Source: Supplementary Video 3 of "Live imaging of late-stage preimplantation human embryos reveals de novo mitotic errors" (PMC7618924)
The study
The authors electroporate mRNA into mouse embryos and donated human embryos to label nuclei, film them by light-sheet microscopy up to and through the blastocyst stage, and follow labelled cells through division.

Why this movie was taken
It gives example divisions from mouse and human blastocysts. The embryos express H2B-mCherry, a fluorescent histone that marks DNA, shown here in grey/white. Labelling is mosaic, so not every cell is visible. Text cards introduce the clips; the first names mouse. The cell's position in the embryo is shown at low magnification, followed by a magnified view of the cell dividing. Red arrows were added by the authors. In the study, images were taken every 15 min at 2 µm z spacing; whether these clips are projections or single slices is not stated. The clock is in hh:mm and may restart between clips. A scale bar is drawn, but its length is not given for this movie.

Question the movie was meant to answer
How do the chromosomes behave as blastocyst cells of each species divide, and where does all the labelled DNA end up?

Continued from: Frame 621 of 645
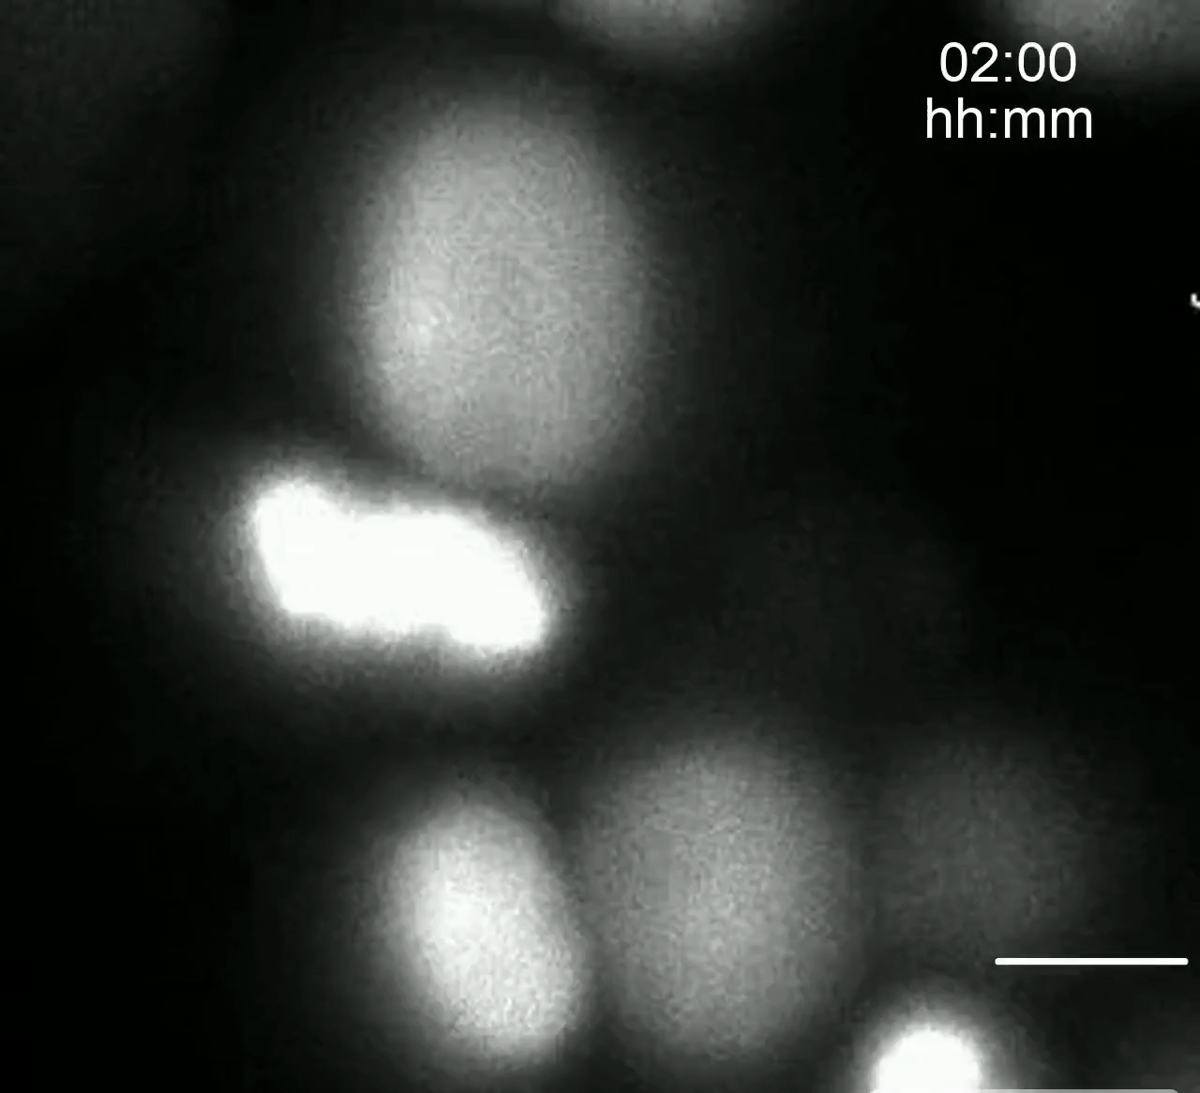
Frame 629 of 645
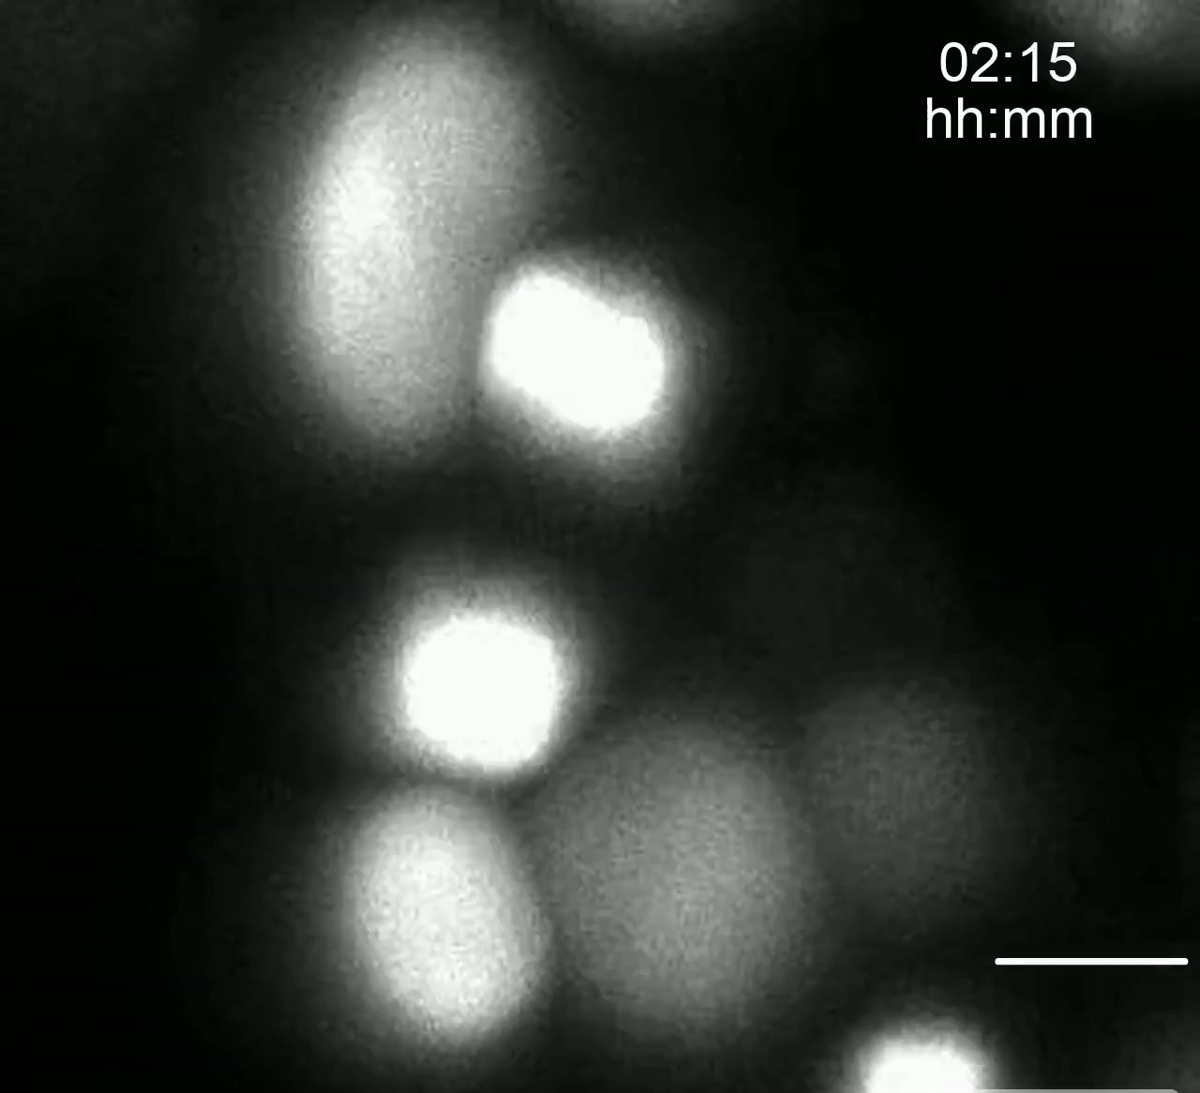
The human cell has separated its sister chromatids into two compact sets, with no lagging DNA visible between them. In one 15-min step the single plate gives way to two H2B-mCherry masses, set apart along an axis roughly perpendicular to it, which supports the edge-on metaphase reading. Each set is shorter than the plate was, and the wide gap fits late anaphase or early telophase, after cohesin cleavage and spindle elongation.

From the first condensed time point to this one took only 30 min, against the mouse cell's long delay, so the checkpoint was probably satisfied quickly. Two cells cannot establish a species difference.

The upper neighbour's nucleus has shifted aside and narrowed beside the upper set, perhaps squeezed as the dividing cell elongates.

The midzone is dark, unlike the mouse cell's at this stage. A brief lag between time points, DNA outside the focal plane, or a trailing arm within the glow below the upper set could still be missed.

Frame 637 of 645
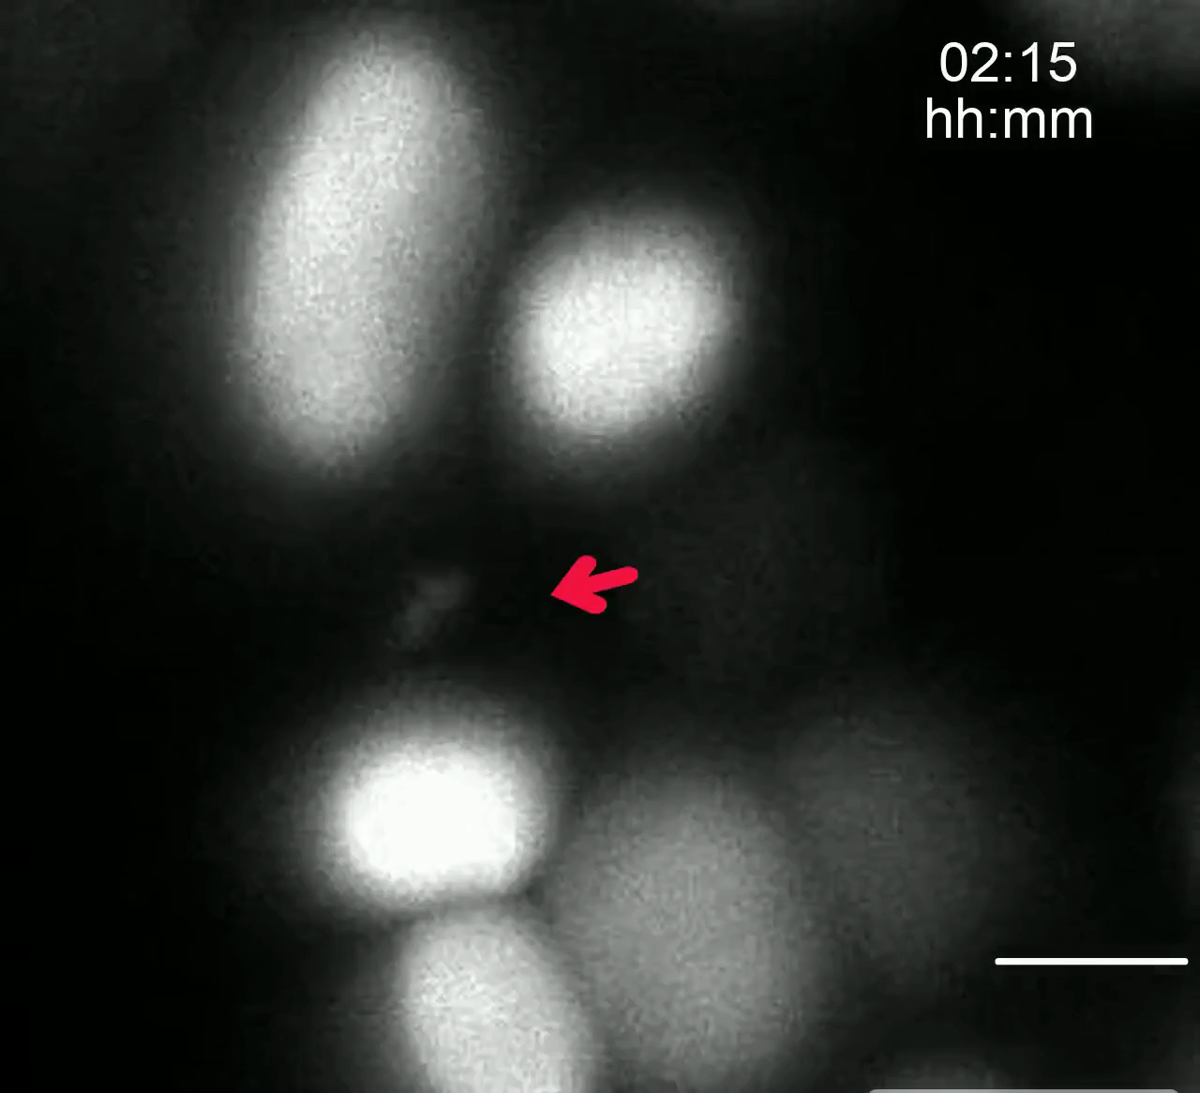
The human cell is leaving mitosis with some DNA outside both forming nuclei, so accurate segregation can no longer be inferred from the dark midzone I described earlier. A faint, elongated chromatin body, marked by the arrow and about 3–4 µm long, now lies between the daughters, nearer the brighter one. That daughter's glow previously covered this region, so its withdrawal may have exposed the body; a shift into focus is also possible. Merotelic attachment could explain such lagging after a rapid metaphase, but an acentric fragment or broken bridge would look similar.

The sets are about 1.5 times farther apart, probably through spindle elongation and daughter spreading. H2B-mCherry is dimmer and broader in the upper set, fitting telophase decondensation, while its sister remains saturated. The image comes before its own stamp: 02:15 is still showing, but this is the next 15-min time point, 02:30.

Unlike the mouse cell's rounded body, this one is still irregular. It may become a micronucleus, but neither an envelope nor its final fate is visible.

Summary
Dividing blastocyst cells condense their chromosomes, align them on a spindle and pull the sister chromatids into two daughter nuclei. The movie follows one mouse and one human cell, and each leaves a little H2B-mCherry-marked DNA outside both sets.

The mouse chromatin is clearly coarser at 00:30 and condensed by 00:45. It gathers into a ragged plate by about 01:00, then waits about two hours; an active spindle checkpoint is one possible reason, though the checkpoint is reported to be weak in mouse embryos (PMC10965688). A small body lies beside the plate at 02:45. The sister sets are apart by 03:00, with a faint body between them. By 04:15 both daughters have interphase nuclei, and the body remains as a small round structure in the gap between one daughter nucleus and a neighbour's. (The stamps lag slightly behind the images, so times here are assigned image by image.)

The human cell stays in interphase until 01:30 while two neighbours enter mitosis. Its chromosomes are condensed at 01:45, aligned at 02:00 and separated by 02:15. At 02:30 a faint irregular body is visible between the daughters. The spindle, kinetochores, envelopes and cell membranes were unlabelled, so the mechanism is inferred.

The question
The movie answers this partly, and better for mouse. In both species most chromatin segregates into two compact sets, while a small piece lags. The mouse body appears between the sets at frame 371, persists at 381 and ends as a probable micronucleus by 425, nearer the daughter that was brighter at 381, although its owner is not proven. In human, frame 621 shows the plate, 629 the separated sets with no visible laggard, and 637 the stray body; its final fate is not shown. Whether either body is a whole chromosome, chromatid or fragment is unknown. One chosen example per species cannot give error rates or a species difference, and dim or out-of-focus DNA could be missed.

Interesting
1. The mouse cell's large nucleus and slow mitosis, with a chromatin projection at 02:15 and a body beside the plate at 02:45, suggest that extra chromosomes or an alignment defect preceded the lag. If so, anaphase began with a chromosome still unaligned, as reported for mouse embryos (PMC10965688). My confidence is low to moderate, because flattening or phototoxicity could contribute. Another mouse cell that the study marks as dividing normally also stays on its plate for at least 45 min. Count labelled kinetochores, film faster at lower light, and partially inhibit Mps1 to see whether the delay shortens.

2. The human cell lags without any delay: it takes about 30 min from condensed to separated, the same as the study's own example of a normal human division. This fits an error the checkpoint cannot see, such as merotelic attachment. My confidence is low, with one cell of each kind. Film kinetochores and microtubules through anaphase.

3. In both species the stray DNA lies nearer the daughter that stays brighter and more compact (frames 381 and 637). Midzone Aurora B, which delays decondensation and envelope reformation in response to incompletely separated chromosomes in fly and human cells (PMC6706241), or local chromatin tension might link the two. My confidence is low, because orientation and focus could explain two cases. Measure decondensation in three dimensions across many divisions, with an envelope marker and an Aurora B activity sensor.

4. Three nearby human cells enter mitosis between 00:30 and 01:45. They may be recent relatives with similar cycle timing, or this may be chance; my confidence is low. Track lineages and test clustering against shuffled division times.

